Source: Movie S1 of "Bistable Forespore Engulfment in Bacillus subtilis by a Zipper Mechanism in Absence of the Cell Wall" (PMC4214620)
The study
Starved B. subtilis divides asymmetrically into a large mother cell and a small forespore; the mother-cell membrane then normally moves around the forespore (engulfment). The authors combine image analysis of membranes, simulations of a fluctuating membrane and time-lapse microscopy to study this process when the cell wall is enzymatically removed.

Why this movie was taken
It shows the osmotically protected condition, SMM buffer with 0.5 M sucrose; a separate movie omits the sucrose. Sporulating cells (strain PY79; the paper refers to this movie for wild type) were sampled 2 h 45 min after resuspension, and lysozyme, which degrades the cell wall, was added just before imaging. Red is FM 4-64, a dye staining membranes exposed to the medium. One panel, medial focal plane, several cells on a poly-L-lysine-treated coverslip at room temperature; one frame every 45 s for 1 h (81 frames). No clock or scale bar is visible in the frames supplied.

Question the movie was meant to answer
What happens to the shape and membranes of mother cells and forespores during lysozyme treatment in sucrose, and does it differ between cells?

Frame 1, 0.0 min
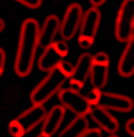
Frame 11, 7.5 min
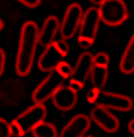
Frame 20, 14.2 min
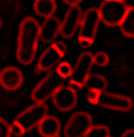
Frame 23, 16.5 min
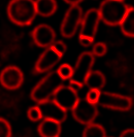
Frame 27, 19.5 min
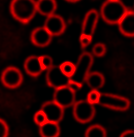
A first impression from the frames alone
Forespores change shape before their own mother cells, suggesting wall restraint fails first at the forespore end. Seen: in the sporangium that later splits, the forespore is already a round bulb by about 4.5 min while its mother cell is elongated. Two forespores become round and ringed while their mother cells are rods. The forespore of the isolated sporangium shrinks and changes outline by 18.8 min, before its mother cell rounds after 21.8 min. Inference: lysozyme or the cell's own septal hydrolases may open the wall first at the septum and forespore pole. This could explain why engulfment does not need mother-cell rounding. A caveat is that a forespore is already close to a sphere, so it needs less wall loss to look round.

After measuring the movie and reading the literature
Forespores look round before mother cells do
When the cell wall of sporulating bacteria is digested, the small forespore often looks round while its mother cell is still a rod, but several forespores were nearly round from the start and most changes came within 1.5 minutes of the mother cell shrinking, so the movie does not show that the wall gives way first at the forespore.

The decisive test, seeing where the wall opens, cannot be done here: only membranes are stained. What can be tested is the order of shape changes.

In the sucrose movie, 5 of 7 sporangia show a round or ringed forespore beside a rod-shaped mother; A and G do not (15, 26). Three of the five forespores (C, E, F) were already nearly round in the first frame (26), so their early roundness says little about wall loss.

The claim that forespores change before their own mothers holds weakly. Scored by mother length, the forespore's largest shape step came 1-2 frames (0.75-1.5 min) before the mother's in B, C and F, and one frame after it in E (38). Scored by area, F's mother starts to shrink with its forespore step (41). In E, the isolated sporangium named by the first reader, forespore area falls from 68 to 38 px2 over frames 19-25 while mother area falls from 415 to 286 (26, 41): they shrink together, and only full mother rounding is later. In A the mother shrinks while the forespore stays a dome. D, whose forespore separates, rounds and bulges over 4.5 min while its mother stays elongated, though that mother tapers (16, 29).

This is mostly the episode the paper describes: mother volume falls about 35% as membranes close round the forespore, with no delay detected (10, 18), and boundary intensity rises after volume loss starts (39). The authors note that mothers stay elongated minutes after lysozyme (10). Their figures show ringed or round forespores on elongated mothers, including zipper mutants just before separation (17) and cells without sucrose (19). In the no-sucrose movie, 4 of 4 sporangia show the picture (27), but n4's mother rounds in step with its forespore while n2's forespore leads (21, 26).

Does the wall fail first at the forespore end? Not shown. A near-spherical forespore needs little release to look round; a rod needs much. One published cell bursts at the distal mother pole when volume loss begins (34), and one non-sporulating rod pinches at a pole (29); these are single cells, and show only that openings need not be at the forespore. Neighbours press on B and C (41).

What remains is small: D and n2, 2 of 11 sporangia followed, do not engulf yet bulge well before their mothers round, plus a short lead in 3 of 4 engulfing cells. Locally weak wall, starting geometry or contact could each do this. The pictures are already in the source; no test of the opening site was found in papers opened, and the 2006 source of the original movies was not reachable (22, 30). Wall labelling, scored against mother volume as well as rounding, would decide.

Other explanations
1. Wall restraint fails first at septum or forespore pole: about 15% as a rule for these cells. Missing test first: no wall label and no hydrolase mutant, so it cannot be tested here. For: D bulges (area +24%) and n2 reaches AR 1.14 at frame 11 with mother AR 2.12 (21, 26); 1-2 frame forespore lead in B, C, F (38). Against: A and G of 7; E; distal-pole burst in Fig. S9 (1 cell, 34).

2. Geometry alone, uniform wall loss: about 45% as a sufficient cause for the non-engulfing cells. For: n4 forespore AR 1.42, 1.25, 1.08 and mother 2.34, 1.94, 1.12 at frames 1, 5, 9 (21, 26). Against: n2 and D lead even when each is scaled to its own starting AR.

3. Membrane detaching from wall in sucrose: about 25% as a contributor. For: E forespore and mother both shrink. Against: necks form without sucrose too (27).

4. Polar opening not specific to forespores: about 20%. For: one non-sporulating rod pinches at a pole, frames 6-9 (29). One cell only.

5. Neighbour contact: plausible in B (adjacent cell rounds at frames 5-7) and C (41). Does not explain E or S4.

6. Tracking artefact: about 5% for the main shape changes, which are visible by eye; more likely for 1-frame lags. Figures overlap because causes can combine.

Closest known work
Nearest: PMC4214620 (source, opened): same movie, same round-forespore-on-rod pictures, explained by zippering and wall remnants. Left as new: only the per-cell order and its 0.75-1.5 min lead, at the sampling limit, plus two non-engulfing cells.
PMC5158138 (keyword passages, 25): wall synthesis and degradation at the leading edge in walled cells; no lysozyme ordering in passages read.
PMC6684271 (passages, 31): septal wall thinned slightly and uniformly, not fully degraded, which does not favour a fully opened septum; no lysozyme experiment in passages read.
PMC9600426 (passages, 35): septal bulges into the mother in hydrolase-impaired walled cells.
PMC12720343 (passages, 32): states that SpoIIIAH and SpoIIQ support engulfment in protoplasts; no wall-order data.
Broder and Pogliano (reference 8 of the source, source of the analysed movies) was not found by search (22, 30) and not read, so prior reporting there is not excluded.

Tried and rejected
Exact synchrony, which I first favoured: the per-frame test (38) gave a 1-2 frame forespore lead in 3 of 4, so the claim is narrowed to 'within 1.5 min'. Cross-correlation lags (38) were inconsistent between AR, area and brightness and between cells, and are not used for a claim. Watershed tracking leaked for B and C mothers and lost several forespores (16, 21); replaced by radial traces, axial profiles and montages (15, 26, 28, 29, 41). Axial mother lengths for G and n1 show jumps that look like peak switching and are not used. Widths for A and C are affected by neighbours. FM 4-64 was not used as a wall proxy.

